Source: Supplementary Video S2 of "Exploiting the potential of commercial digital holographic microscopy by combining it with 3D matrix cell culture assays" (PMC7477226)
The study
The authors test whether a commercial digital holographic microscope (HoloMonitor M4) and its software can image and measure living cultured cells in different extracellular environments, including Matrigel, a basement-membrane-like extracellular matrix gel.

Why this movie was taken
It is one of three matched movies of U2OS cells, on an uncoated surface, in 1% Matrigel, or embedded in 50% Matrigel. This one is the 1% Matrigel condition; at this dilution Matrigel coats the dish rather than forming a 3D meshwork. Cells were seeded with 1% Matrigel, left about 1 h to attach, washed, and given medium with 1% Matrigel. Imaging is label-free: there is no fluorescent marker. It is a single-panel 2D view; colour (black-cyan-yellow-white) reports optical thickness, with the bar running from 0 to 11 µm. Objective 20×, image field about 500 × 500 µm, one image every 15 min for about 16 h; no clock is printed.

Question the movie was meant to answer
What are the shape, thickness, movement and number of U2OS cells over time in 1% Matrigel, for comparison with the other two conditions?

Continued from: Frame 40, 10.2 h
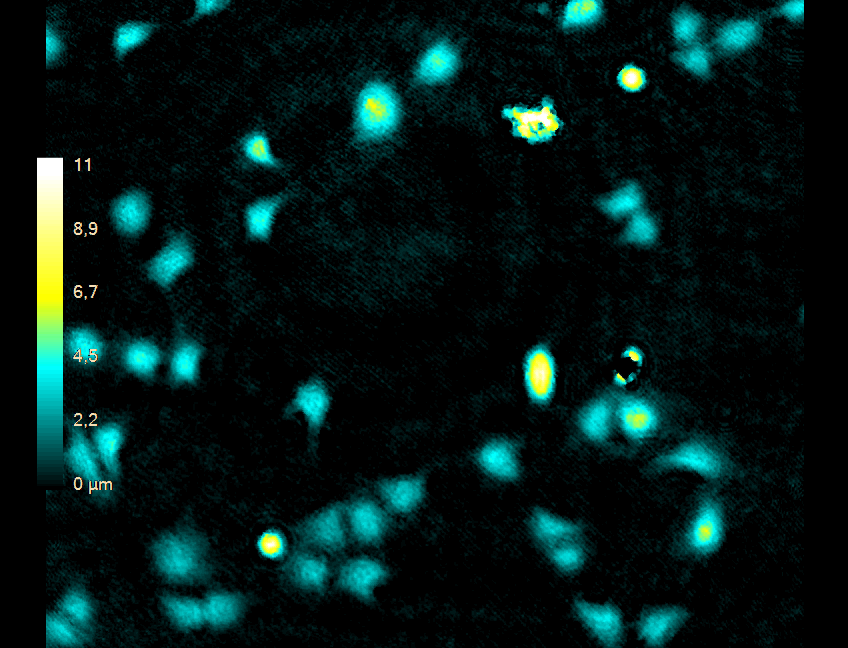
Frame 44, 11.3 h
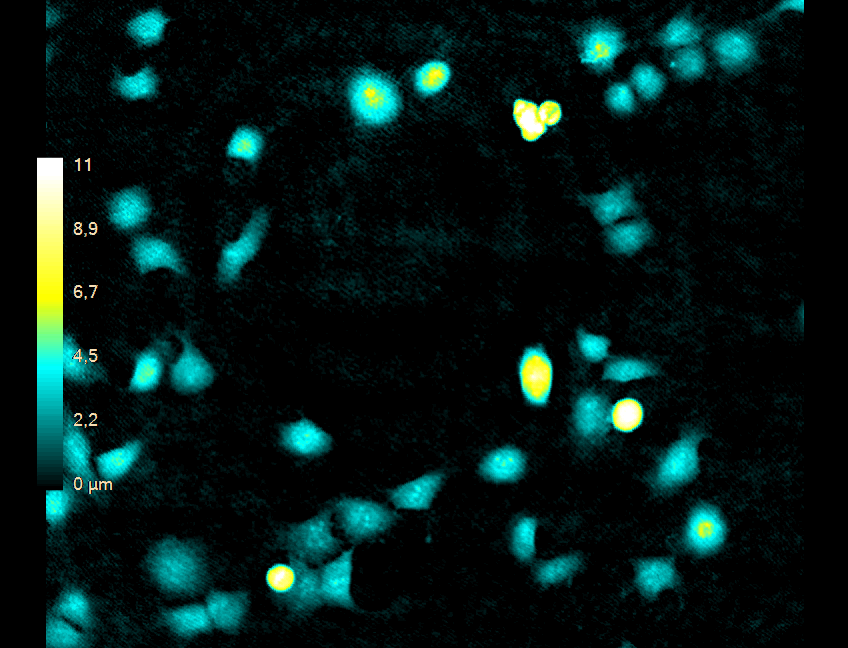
Two of the three rounded cells finish normal bipolar mitosis, so the hollow look of the one right of centre was indeed a thickness-calculation failure. Both are pairs by 10.5 h; its daughters are already about 4–6 µm thick, while the top-right pair reaches 4–5 µm by 11.0 h. The third, beside the lower-middle cluster, stays spherical for at least an hour without dividing, longer than most earlier mitoses. A bright band crosses it from 10.5 h onward, as in several other rounded cells, and is probably its chromosomes gathered on a metaphase plate. The wait therefore seems to come after most chromosomes have aligned; a few poorly attached ones could hold back anaphase, though stalled death is possible. Another cell, right of centre, rounds above about 11 µm in the last step while its flat neighbour stays attached.

The abnormal daughters' many knobs merge or retract into a few smooth lobes, still thick and unspread. Vigorous blebbing has subsided, but thickness is not collapsing, so death is not settled.

Left of centre, a branched cell jumps roughly 25 µm toward its trailing-looking process in the last step, becoming compact; the process was probably an anchored front that actomyosin pulled against.  The thick oval cell stays near 9–10 µm, still undivided.

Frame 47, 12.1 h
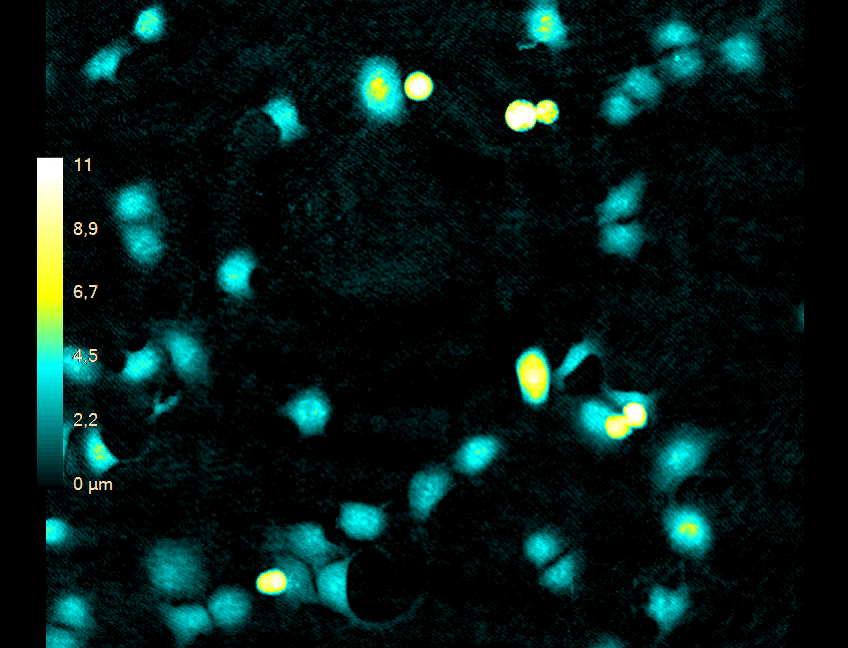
Bipolar mitosis goes on, and the delayed cell finally progresses. Round since about 10.2 h, the cell beside the lower-middle cluster keeps its bright band, the probable metaphase plate, through 11.8 h, more than an hour after the band became clear, then is stretched across that axis by 12.1 h. This fits anaphase after a long metaphase and makes stalled death less likely, though two daughters are not yet distinct. Right of centre, the cell that rounded at 11.3 h stays spherical through 11.8 h and is two thick daughters by 12.1 h. Near the top, the smaller of two neighbours rounds abruptly by 11.5 h and probably enters mitosis.

The abnormal daughters consolidate into one large smooth sphere touching a smaller one. Two may have fused, which weakens the case for apoptosis, but swelling of dying cells remains possible.

Several crawling cells, on the left and in the lower-middle cluster, form deep concave edges drawn into long thin arcs. One on the left thickens as a thin scrap remains near its arc's far end, probably an adhesion left by the contracting body.

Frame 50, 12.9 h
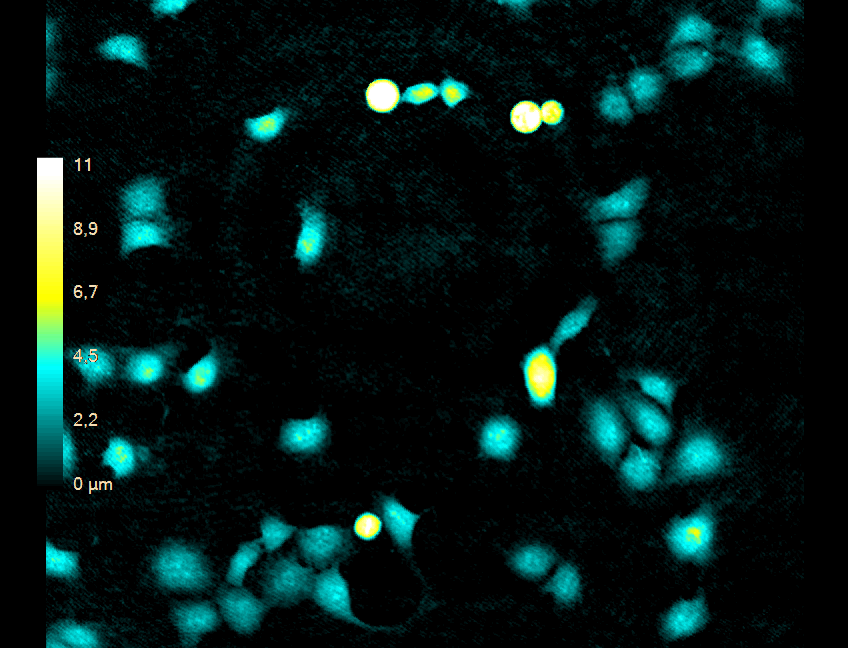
Mitoses keep finishing and starting on this coat. The delayed cell beside the lower-middle cluster does divide, confirming late anaphase rather than stalled death: by 12.3 h one daughter has thinned ahead of the other, and both are about 4 µm by 12.6 h, then part. Near the top, the smaller rounded cell divides after at least an hour, and its daughters are already down to about 5–7 µm by 12.9 h. Its larger neighbour, the broad cell that formed the earlier crescent, rounds above 11 µm by 12.6 h; at about 20 µm across it is clearly larger than most mitotic spheres. A lower-middle cell has been round since 12.3 h and already shows a bright band, probably a metaphase plate; both probably await division. The daughters right of centre flatten within two steps and wedge between neighbours.

Left of centre, a cell extends a thin process by 12.3 h, creeps for two steps, then shifts roughly 45 µm in one. Anchoring the front before actomyosin releases the rear would explain this. On the left, the scrap fades, probably as stranded adhesions break up.

The abnormal spheres and the thick oval cell remain unspread and undivided.

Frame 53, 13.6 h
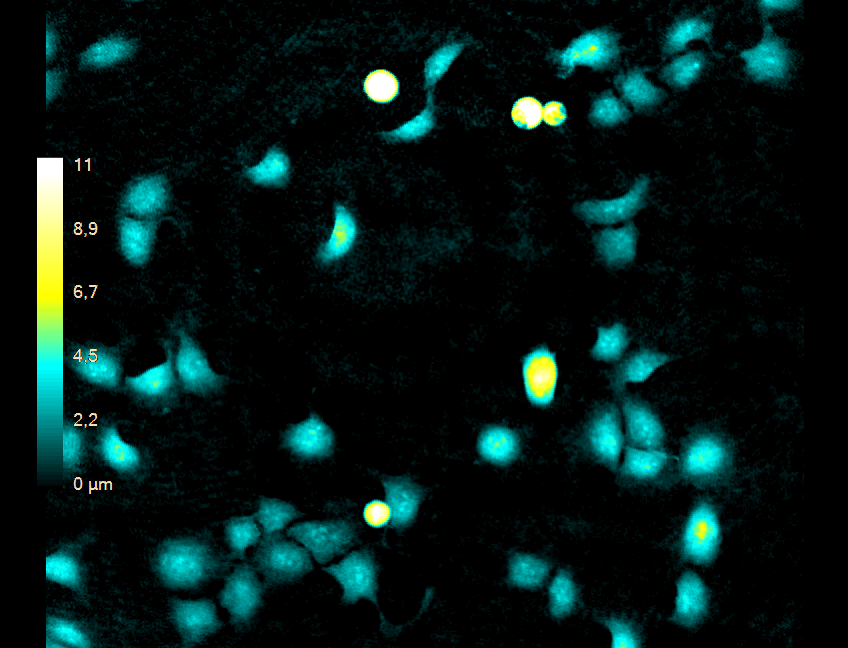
Crawling and reshaping dominate this interval; no cell divides. Near the top, the newest sisters flatten from about 5–7 to 4–5 µm by 13.1 h and pull apart, yet a thin strand still joins them at 13.6 h, probably an intercellular bridge awaiting abscission while the two crawl against it. Their large round neighbour has stayed spherical for about an hour and the lower-middle sphere for about 1.3 h. Both exceed the usual 45 min. The lower-middle sphere keeps its bright band, so it is probably held in metaphase, as the earlier delayed cell was before dividing; the large sphere is too thick to show one.

Left of the sisters, a cell draws out a long tail by 13.4 h, then retracts it and becomes a crescent, moving roughly 20 µm with its concave edge behind. The long arc in the lower-middle cluster loses its link to the upper cell by 13.1 h and remains as a curved tail on the lower one, as if an adhesion had let go under tension. Cells also crawl in from the top and bottom edges, so cell number rises here without division. The abnormal spheres become mottled but stay unspread.

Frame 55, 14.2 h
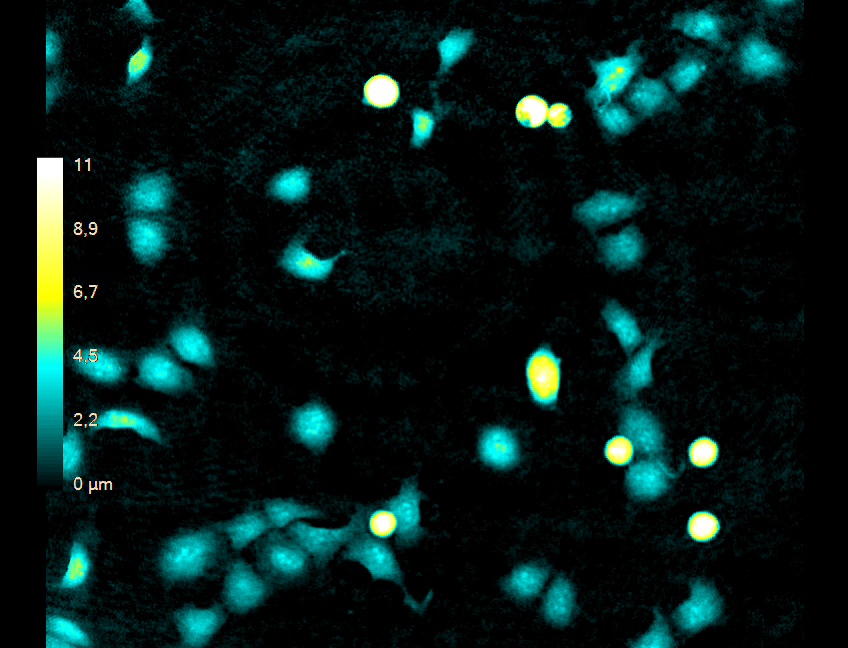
Mitotic entry resumes after the lull, with three neighbours at the lower right rounding almost together. The lower one, already thickened at 13.6 h, is a sphere by 13.9 h. The cell above it is still angular then and round by 14.2 h, and a member of the adjacent cluster thickens to about 6 µm before rounding. Mitosis is likely, but none has divided. The two older spheres, near the top and lower middle, have now been round for about 1.6 and 1.9 h, so mitotic arrest or death becomes more plausible. The lower-middle one still shows its band at 13.9 h, which favours metaphase arrest over death; by 14.2 h the band is broader, so the plate may be turning or loosening.

The top sisters' strand breaks into faint remnants as the lower sister contracts and thickens, then partly flattens, so abscission has probably occurred. Left of centre, a crescent moves roughly 25 µm toward its formerly concave side, then forms a new concavity behind it; a concave edge therefore does not fix the rear. The long tail in the lower-middle cluster shortens to a hook, as expected when an adhesion releases. The abnormal spheres and thick oval cell stay unspread.

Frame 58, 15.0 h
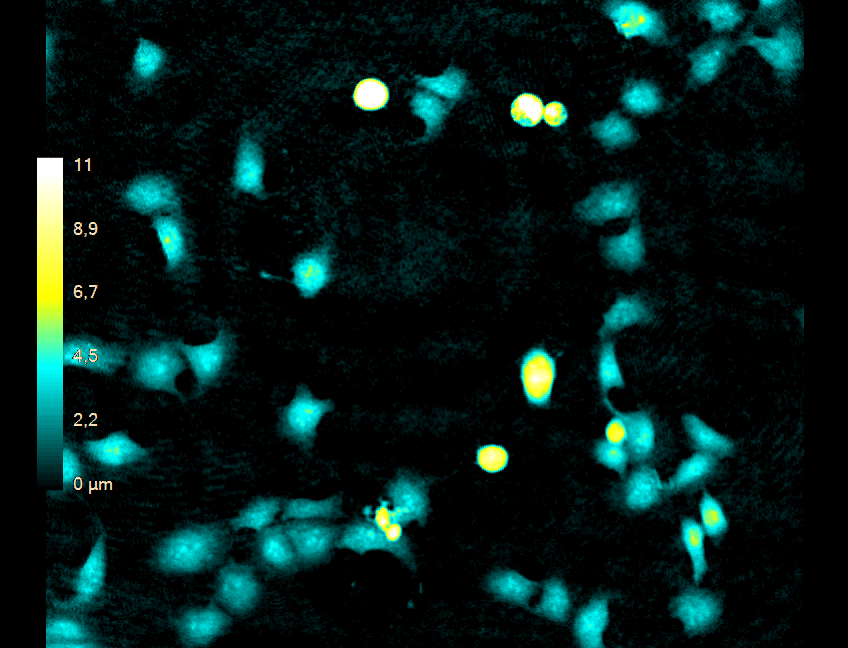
The lower-right mitoses follow through. The lower sphere is two daughters by 14.4 h and the upper one by 14.7 h; the upper pair is already about 4 µm by 15.0 h, so the later division re-spreads faster. The third, within the cluster, is probably dividing too, as one thick and one thinner body replace it by 15.0 h. An isolated cell nearby rounds abruptly in the last step, a likely mitotic entry.

The long-held lower-middle sphere becomes oval at 14.7 h, then two thick bodies ringed by small knobs at 15.0 h. A late division with cortical blebbing fits, but so does apoptotic fragmentation after mitotic arrest. The top sphere remains round after about 2.4 h.

Left of centre, a cell extends a thin process by 14.4 h and its body follows, while the crescent stretches, then contracts toward one end, leaving a tail that is probably a retraction fibre. The top sisters touch again, so abscission does not prevent renewed contact. The abnormal spheres and thick oval cell remain unspread.

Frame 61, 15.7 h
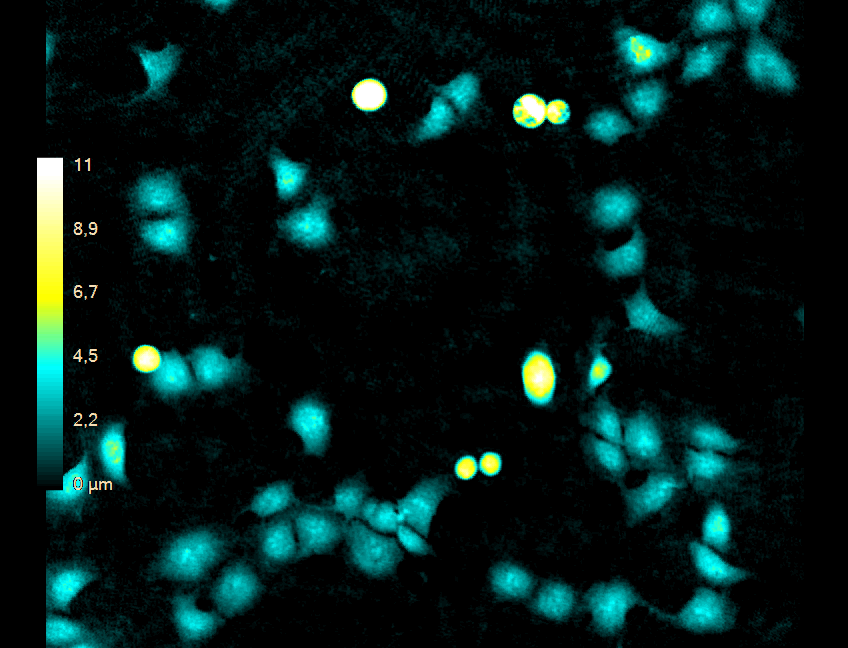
The delayed lower-middle cell turns out to have divided late rather than died: its two thick bodies thin by 15.2 h and, by 15.5 h, are flat cells about 4 µm thick fitted among their neighbours. The knobs of the last note were therefore probably transient cortical blebbing during mitotic exit. The daughters in the lower-right cluster also flatten side by side, confirming that division. The isolated round cell becomes two separated spheres by 15.7 h, about 45 min after rounding, with re-spreading still ahead.

At the left, a flat cell contracts by 15.2 h while tethered to its neighbour, then is a sphere against it by 15.5 h, roughly 35 µm away. Surviving attachments probably drew it there during mitotic entry. Left of centre, the tailed cell leaves its tail behind and moves away with a concave rear, supporting the retraction-fibre reading.

The top sphere stays round after about 3 h, suggesting arrest or death; the abnormal spheres and thick oval cell remain unspread. Cell number has nearly doubled to just under sixty, mainly through division with some entry at the edges.

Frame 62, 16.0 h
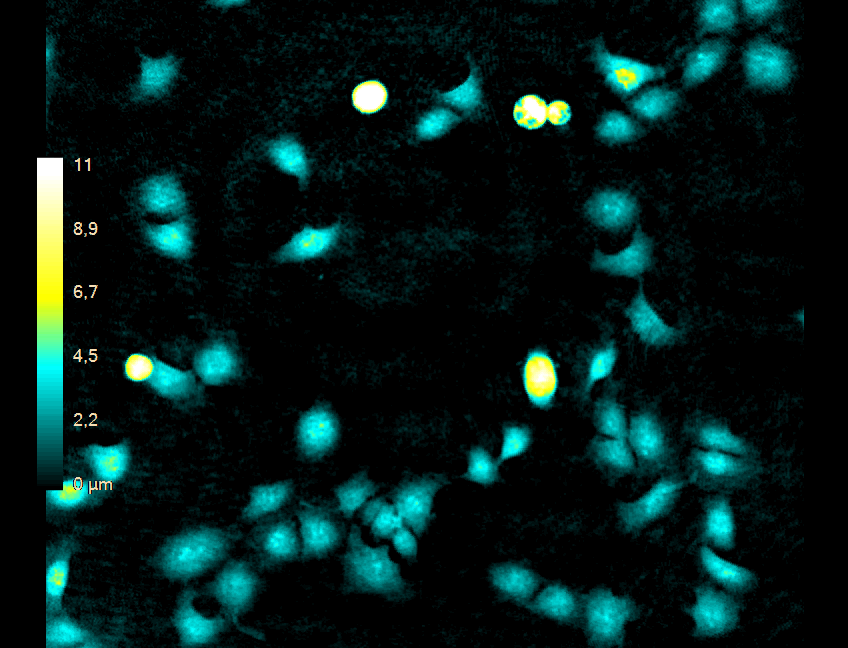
The isolated sisters leave mitosis quickly. Spheres of about 7–9 µm at 15.7 h, they are angular cells of about 4–5 µm one step later, their centres roughly 12 µm farther apart and only their tips still close. Fresh adhesions on the Matrigel coat are probably flattening them and pulling them apart as cortical tension falls.

The round cell at the left stays spherical for at least 30 min, so mitosis is likely but unproven as the movie ends. Its flat neighbour becomes concave and partly separates from the next cell. Left of centre, two neighbours part: the upper moves about 13 µm with a tail behind, while the lower stretches between two tapered ends. One top sister forms a concave edge drawn into a thin arc, and a strand between two bottom-right cells disappears, probably as an adhesion releases.

The top sphere has now been round for about 3.4 h, so arrest or death remains likely. The abnormal spheres and thick oval cell end unspread, their fates unresolved.

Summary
U2OS cells spread by gripping the Matrigel coat through adhesions, crawl by lamellar protrusion and probable actomyosin contraction, and give up most of that grip to divide. At 0 h about thirty mostly flattened cells are present, and crawling is evident by 1 h. Through 16 h they cycle between oval, tapered and crescent shapes, sometimes leaving strands that are probably retraction fibres. Mitosis recurs throughout, about two dozen two-way divisions in all, with lulls around 5.5 and 13.6 h. A flat cell rounds within one or two frames, usually stays spherical for about 30 min to 1 h, and divides; most daughters flatten to about 4–5 µm within 15–45 min. Two delayed cells, round from about 10.2 and 12.3 h, divide by 12.3 and 15.0 h. One large cell, thick near the top from the start, divides three ways by 7.9 h, and its daughters bleb, merge or swell and never re-spread. Another has been round since 12.6 h. Just under sixty cells are present at the end, crowded in the lower half.

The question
Attached cells are mostly 3–5 µm thick, with variable outlines; rounded mitotic cells reach about 7–11 µm or more. Cell number nearly doubles, mainly by division (pairs at 4.7 h), with some entry at the edges; compare 0.0 and 16.0 h. Movement is intermittent: cell centres shift about 4 µm per 15 min step at the median and 10 µm at the 90th percentile, with rare jumps near 45 µm (12.9 h). The matched movies differ. On the uncoated surface cells are thicker (body thickness about 7 falling to 5 µm, against 4.3 falling to 3.5 µm here) and move less, about 0.7 µm per step; in 50% Matrigel they stay near 4.7–5 µm and move about 0.5 µm. The thin coat therefore goes with the flattest, most mobile cells. Step sizes come from matching nearest cells after removing drift, with one movie per condition. Crowded clusters in the other two movies prevent a fair count. Thickness is inferred from optical phase, saturates near 11 µm, and loses thin lamellae.

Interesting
1. The three cells with the largest optical volume at 0 h, 2.2–2.8 times the median, all fail to divide normally. Followed frame by frame, the thick cell near the top becomes the three-way division, the broad cell beside it becomes the long-lasting sphere, and the thick cell right of centre flattens, then contracts to the oval that never divides. Polyploidy with extra centrosomes could explain this. Confidence: high for identities and outcomes, low to moderate for the shared cause. Test: track labelled histone, centrosomes and a death reporter.

2. Mitotic delay is often survivable: two cells divided after roughly 2 to 2.7 h. Each showed a bright midline band, probably a metaphase plate, for more than an hour before dividing, so the delay seems to follow alignment of most chromosomes. A few poorly attached chromosomes could sustain the checkpoint. Confidence: high for the delay, moderate for the plate, low for the cause. Test: image chromosomes and inhibit the spindle checkpoint kinase MPS1.

3. Some cells extend a process, pause, then move the body abruptly, suggesting front anchoring before rear release. Confidence: moderate. Test: image paxillin and myosin every minute, with and without myosin inhibition.

